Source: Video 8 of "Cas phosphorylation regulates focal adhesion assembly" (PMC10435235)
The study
The authors use live TIRF microscopy, which shows only the part of the cell close to the glass, to follow adhesion proteins as cultured human cells attach, spread and migrate, and test what Cas and its signalling partners do there.

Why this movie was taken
Most of the study uses cells on collagen I, whereas earlier work by others used fibroblasts on fibronectin, so the two coatings are compared. The cells are MCF10A, a normal immortalised human mammary epithelial line. Magenta is Cas, tagged with mScarlet at its own gene; green is YFP-vinculin, a focal adhesion protein, expressed at near-endogenous levels. Two panels, each a separate recording: left, collagen I (labelled COLI); right, fibronectin (FN). Cells are filmed during attachment and spreading, 20 s between time points; no clock is printed. The left panel is black in the last usable frame, probably because that recording is shorter. Scale bars 10 µm.

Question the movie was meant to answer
Where and when do Cas and vinculin appear as cells attach and spread, and does this depend on the coating?

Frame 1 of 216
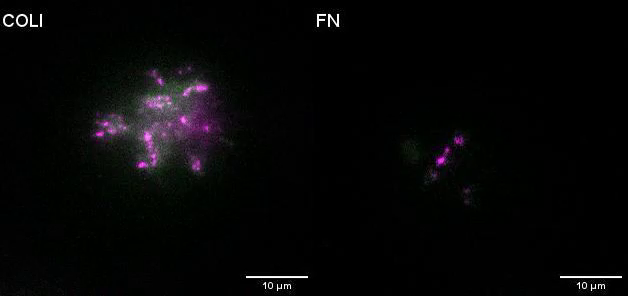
These mammary epithelial cells are just settling onto matrix, where integrins at the cell's underside must bind ligand, cluster and link to actin before the cell can spread. Collagen I is normally gripped mainly by α2β1-type integrins, fibronectin by α5β1 and αv integrins. Inside the membrane, talin couples integrin to actin, and vinculin reinforces that link by binding talin stretched under force. Cas is a scaffold: in other work, Src-family kinases phosphorylate it at adhesions, and it then recruits Crk and DOCK180 to activate Rac and drive protrusion (PMC2553404). The experiment asks whether Cas and vinculin arrive together or in sequence, and whether the ligand matters.

On collagen, the cell already touches the glass over roughly 15-20 µm, and Cas is concentrated in discrete spots and short rows, many near the edge of the contact area. Vinculin is mostly a diffuse haze, probably cytosolic protein near the membrane; it is modestly enriched at many Cas clusters and prominent in only a few. On fibronectin, the cell has made only a few small Cas-positive contacts, with barely any vinculin. Cas-rich clusters with little vinculin suggest young adhesions, but one frame cannot show order of arrival, and the two cells are visibly not at the same stage.

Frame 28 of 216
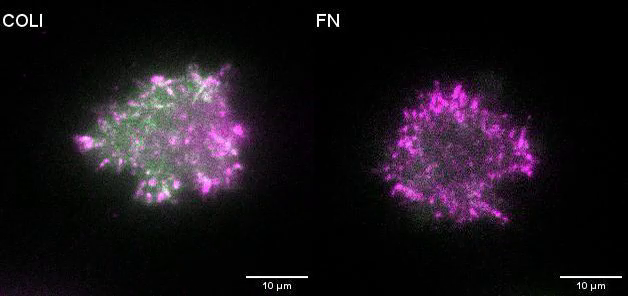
Both cells are now spreading, and adhesion assembly appears to proceed in steps, with Cas first. Within only 3 minutes the fibronectin cell widens its contact from scattered spots across roughly 8 µm to about 25 µm, its edge advancing nearly 3 µm per minute. Cas clusters multiply under the cell, then become concentrated in a peripheral band as the centre loses most of its bright ones. One Cas cluster formed ahead of the main contact and the spreading edge later reached it, as expected if a protrusion touches down and integrins cluster before the membrane between fills in. Vinculin stays weak there.

The collagen cell, already attached, spreads less, to about 27 µm, but vinculin now joins Cas in short, elongated adhesions, especially along one margin, while many outermost clusters remain Cas-rich. This supports the earlier idea that Cas-rich clusters are young; vinculin probably follows as actomyosin pulls talin open. Fibronectin's weaker vinculin may reflect a later start, lower expression or display scaling, rather than ligand.

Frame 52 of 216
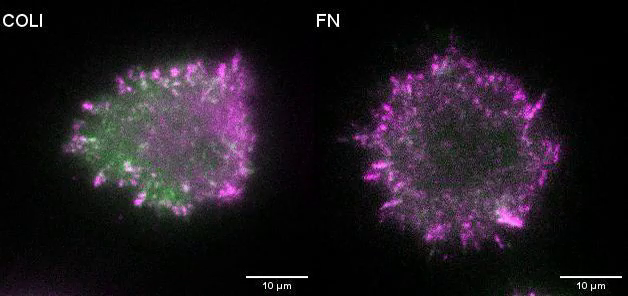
The fibronectin cell keeps spreading by building new adhesions at its edge and dismantling older ones behind, so its Cas ring moves outward instead of simply filling in. Over less than 3 minutes its contact widens from about 25 to 33 µm and becomes rounder as an indentation fills, while its centre loses Cas clusters. The edge now advances about 1.5 µm per minute, half its earlier speed. This is what Rac-driven actin polymerisation around the whole margin would produce, though neither is labelled. Some adhesions lengthen radially, probably along actin bundles under tension. One Cas streak thickens into a wedge that stays nearly fixed as the margin fills in around it, and vinculin now brightens faintly on its inner side.

The collagen cell gains only a few micrometres. Cas foci line up along its outer margin, with vinculin-rich spots often just behind and several earlier inner vinculin streaks fading. This placement supports Cas preceding vinculin. Vinculin's first hints on fibronectin suggest the same order there, but later, so timing or expression could still explain the difference.

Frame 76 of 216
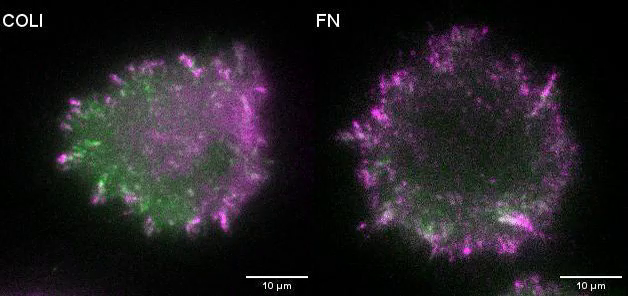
The fibronectin cell is now maturing its adhesions while still spreading, and vinculin joins where Cas already sat. Over less than 3 minutes its contact widens from about 33 to 37 µm, more slowly than before, and the Cas ring travels outward around a centre with few clusters. The large Cas wedge has divided into zones: its inner end stays nearly fixed and becomes vinculin-rich, while Cas dominates the outer tip. Probably the older end carries more actomyosin load, which exposes vinculin sites on talin, and Cas unbinds or is removed there as new integrin complexes form at the tip. Patchier vinculin behind the Cas band along the nearby margin fits this, but is too recent to weigh heavily.

The collagen cell also gains roughly 4 µm, extending radial adhesions with Cas tips and vinculin streaks just inside. Fibronectin therefore supports the same Cas-to-vinculin order, weakening the idea that it prevents vinculin recruitment. Whether the delay comes from ligand, start time or expression remains open with one cell each.

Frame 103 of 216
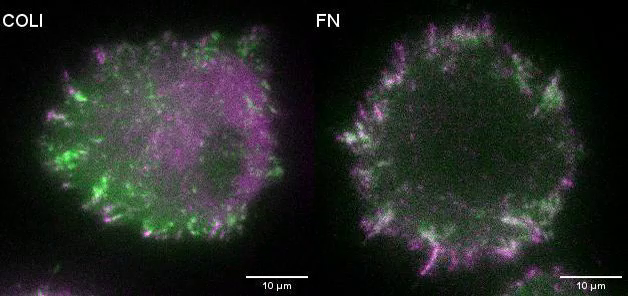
Adhesions in both cells are maturing faster than new Cas-rich ones form, so the balance shifts from Cas toward vinculin over 3 minutes. The fibronectin cell has nearly stopped widening, at about 40 µm, and its central Cas clusters are almost gone. A long Cas streak at its margin gradually becomes vinculin-rich in place, vinculin rising by about half as Cas falls by about a quarter, which is stronger evidence for sequential recruitment than inner-outer position alone. Younger contacts still start with Cas: midway through, a Cas-rich spike extends outward from a vinculin-rich patch and persists, with vinculin strongest at its base, probably along a filopodium-like actin bundle.

The collagen cell gains roughly 4-5 µm. Bright Cas streaks along one margin dim as vinculin-rich spots appear there, and elsewhere vinculin brightens just behind advancing Cas tips. Bleaching could add to Cas's decline, but cannot explain vinculin's gain. Cas probably unbinds or is degraded as tension stabilises the talin-vinculin link. Both coatings therefore support the same order; the coating's effect on timing remains unresolved.

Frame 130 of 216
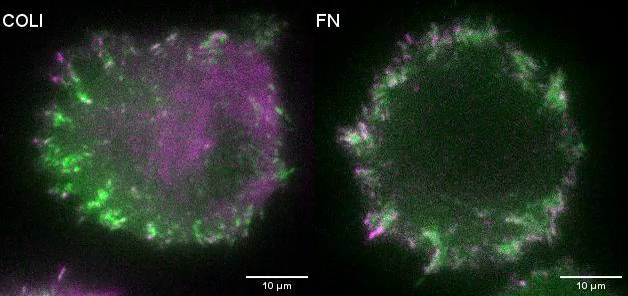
Spreading has nearly stalled on fibronectin but not on collagen, and in both cells existing contacts keep maturing where they stand. On fibronectin the contact stays near 40 µm over these 3 minutes. The Cas-rich spike from the last note now provides a clear test: it barely moves, yet along its outer half vinculin rises by about a third while Cas falls by about a quarter. This in-place conversion is probably load building along its actin bundle and exposing talin's vinculin sites. Elsewhere on that margin a fresh Cas-rich streak appears late, outside an older mixed adhesion, so new assembly has not stopped.

The collagen cell gains about 3 µm, filling out one corner, where Cas-rich spots sit ahead of vinculin streaks, and now matches the fibronectin cell's size. Vinculin-rich adhesions along its neighbouring margin persist as their Cas tips fade. Its diffuse Cas, around a darker oval, lacks adhesion-like clusters and is probably a cytosolic pool; uneven TIRF illumination could also shape it. The two coatings now look more alike, favouring a shared programme.

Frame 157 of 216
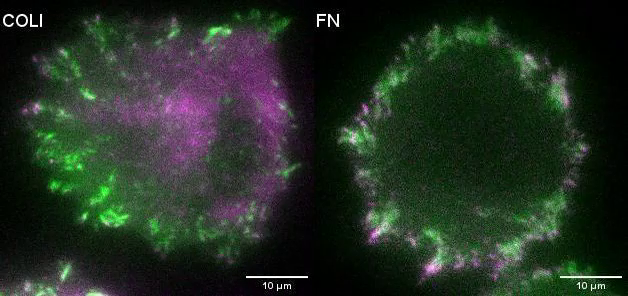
The Cas-to-vinculin conversion continues, and a neighbour at the edge of the collagen recording now shows a version of it: a spike that earlier held only a faint trace of both proteins becomes Cas-rich, stays nearly fixed, and then gains vinculin over about 2 minutes while Cas levels off. Here Cas surges into an existing contact rather than marking a new one. In the main collagen cell, Cas-rich spots at one corner become vinculin-rich inside Cas tips, and a mixed cluster elsewhere on the margin gains vinculin. The contact advances by roughly 2-3 µm in places, with a fresh Cas-rich spot leading one protrusion.

The fibronectin cell stays near 40 µm but keeps renewing contacts. Cas brightens again, by about half, near the outer end of the spike that had turned vinculin-rich, and small Cas-rich spots appear along the adjoining margin. Conversion is therefore local rather than final for the whole adhesion; probably new integrin complexes form at its tip while its older base bears load. This also argues against bleaching as the sole cause of Cas loss.

The collagen cell's interior Cas shifts and briefly forms bands without matching vinculin, which fits a mobile, non-adhesion pool.

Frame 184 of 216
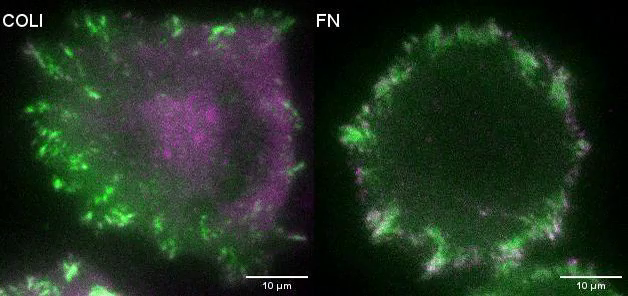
Spreading slows further on collagen, to under 2 µm in 3 minutes, and both cells now mainly convert existing contacts; the Cas tips noted last time are the ones changing. On collagen, the Cas-rich spot that led one protrusion becomes vinculin-rich almost in place, chiefly because its Cas falls by more than half, mostly within the first minute or so, while vinculin rises only modestly. A thin spike also reaches beyond the opposite margin: both proteins appear in it faintly together, Cas at most slightly ahead, and rise in parallel over about 2 minutes until vinculin just leads. This late contact fits the Cas-first order only weakly, so the two proteins can also assemble almost together.

The fibronectin cell stays near 40 µm. The spike tip that had regained Cas turns mixed again, and brief Cas-rich spots still arise along the rim, so slow renewal continues without net advance, probably because protrusion and contractile pull are balanced.

The collagen cell's interior Cas gathers into a patch beside the darker oval, with small brighter spots but no matching vinculin, still resembling a non-adhesion pool. Cas's general dimming could include bleaching; vinculin's local gains could not.

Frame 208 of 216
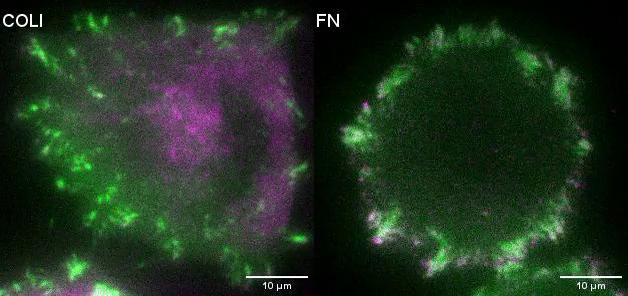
Fibronectin spreading has stopped and collagen spreading has slowed to about 1 µm over these 2.7 minutes, yet individual adhesions still shift from Cas toward vinculin. On collagen, the late spike noted last time stays anchored while vinculin roughly doubles along it in about 2 minutes and Cas stays nearly level, becoming a minor part. Vinculin can therefore accumulate without Cas leaving, so the two changes need not be one exchange. The Cas-containing tip at the far corner also gains vinculin, and one part of that margin advances by 1-2 µm. Local conversion without much spreading suggests that load on each contact, probably from actomyosin, matters more than the cell's overall stage.

The fibronectin cell stays near 40 µm. A Cas-rich spot on its rim becomes mixed, while a new one appears just outside an older adhesion, so renewal persists. Its neighbour briefly forms bright Cas-rich spots that become mixed or fade within about a minute; some young contacts may therefore disassemble rather than mature.

The collagen cell's interior Cas keeps rearranging without matching vinculin, again unlike stable adhesions.

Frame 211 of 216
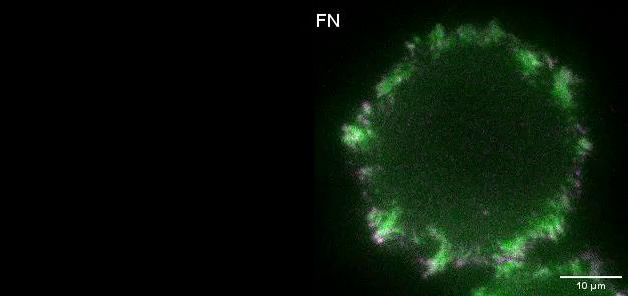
The fibronectin cell holds its spread shape while the contents of its rim adhesions fluctuate. Over these 20 seconds its contact stays near 40 µm, the centre remains almost free of clusters, and the main adhesions stay anchored. Several rim adhesions look slightly more vinculin-rich in their inner parts, with Cas still at some outer tips, but only because Cas dims a little along the whole rim while vinculin holds steady. One such step cannot separate conversion from fluctuation in Cas or its imaging; the inner-outer arrangement itself still fits older, loaded bases inside younger tips.

The collagen recording has ended, so its blank panel says nothing about that cell.

Taken together, both coatings support the same local sequence: Cas marks most new contacts first, then vinculin builds in many of them, often as Cas declines, probably as actomyosin load opens talin. Vinculin came later on fibronectin, but with one main cell per coating, starting stage and expression could explain that as well as ligand.

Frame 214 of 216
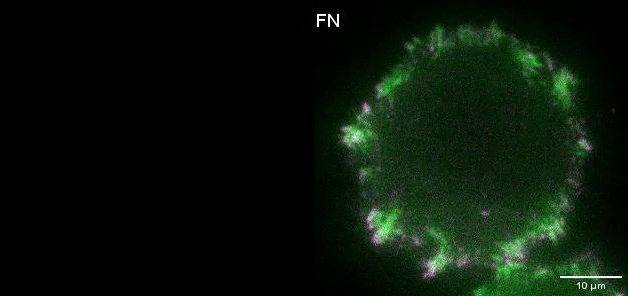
The fibronectin cell keeps its size, near 40 µm, and over these 20 seconds only the Cas content of its contacts changes noticeably, while the large vinculin-rich adhesions stay anchored. Cas is still concentrated along their outer edges, as expected if new integrin complexes keep forming outside older, loaded parts. Between two of these adhesions, where the margin curves inward, a small spot regains Cas it had briefly lost. Its vinculin, about twice the local level, does not change, so this is probably Cas fluctuating at an established contact, not a new one. In fibroblasts, Cas in adhesions exchanges with a half-time of about 10 seconds (PMC3901934), fast enough for such flicker.

A small contact about 7 µm inside the margin does the same: Cas brightens by about half almost in place, while vinculin stays at roughly one and a half times its surroundings. This spot has stayed there for minutes, so it is probably a small adhesion left behind as the margin moved outward, rather than a fresh cluster or a passing vesicle. A brief rise in Cas therefore does not by itself identify a young adhesion; later vinculin gain at the same site is the stronger evidence.

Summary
These mammary epithelial cells attach through small integrin contacts, spread by adding new ones at the rim, then reinforce them, all in just under 24 minutes. Cas dominates most contacts first. At 0 min, Cas clusters carry little vinculin on fibronectin and only modest vinculin on collagen. By 3 min vinculin has joined some adhesions on collagen; on fibronectin it shows faintly by about 6 min and clearly by about 8. The fibronectin cell carries a ring of Cas clusters outward as its centre clears, its edge slowing from nearly 3 µm per minute, and nears 40 µm by about 11 min. The collagen cell starts broader, spreads more gradually and keeps widening to about 45 µm. From 8 to 14 min many adhesions shift from Cas-rich to vinculin-rich, some almost in place, and local conversion continues to about 23 min. Probably integrin clustering brings in Cas, whose known Src-Crk-Rac signalling could drive protrusion (PMC2553404); in the same study's other recordings, cells lacking Crk and CrkL or given a Src-family or Rac inhibitor stay small. Actomyosin load may then open talin for vinculin, though Cas can also bind vinculin directly (PMC3901934). Integrins, talin, Rac and force are not labelled. The collagen recording's last image is at 23 min; the fibronectin cell's rim contacts still fluctuate in Cas at the end.

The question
Partly. Where and when is clear: Cas appears first, in the earliest clusters and later at the outer tips of rim adhesions; vinculin follows, behind Cas or along the same structure, often as Cas declines. Frame 1 shows Cas with little vinculin, frame 76 Cas tips outside vinculin-containing bases, and frames 130 and 208 vinculin-rich adhesions. In-place conversion on fibronectin around frames 76-130 is the strongest evidence. A late spike on collagen (frames 166-208) is weaker: both proteins appeared almost together, and vinculin then doubled without Cas loss. Both coatings give Cas-first adhesions, so the order is not peculiar to collagen. Whether coating alters timing or amount is unresolved: there is one main cell per coating, at different starting stages, and expression and display scaling may differ. Starting stage is a likely cause, because another recording from this study (Video 1) follows a cell on collagen from first touch, and it too forms a Cas ring with little vinculin for its first minutes. Bleaching may exaggerate Cas loss, but not vinculin gain.

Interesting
First, Cas returned to the outer end of an already vinculin-rich spike on fibronectin (about 14-17 min), then the tip became mixed. One adhesion may hold zones of different age. I am fairly confident of the pattern, less of the cause. Photobleaching recovery of both proteins at tip and base, with a talin tension sensor and brief myosin inhibition, would test it.

Second, the collagen cell's interior Cas formed shifting bands and patches beside a darker oval without matching vinculin; the fibronectin cell's centre stayed dim. It could be a cytosolic or vesicle-associated pool, or membrane height. The difference is clear, but it is probably not set by the ligand, since other cells in the study, not plated on fibronectin as far as the captions say, include both dim centres and interior Cas patches. A membrane marker, an inert mScarlet control and more cells would help.

Third, on collagen vinculin-rich adhesions were densest along one side, whereas on fibronectin they ringed the cell. This could reflect early polarisation or uneven contractility, but diffuse vinculin was also brighter on that side and diffuse Cas on the opposite one, so uneven illumination may contribute. With one cell each, confidence is low. Traction maps with labelled myosin in many evenly lit cells per coating would test it.

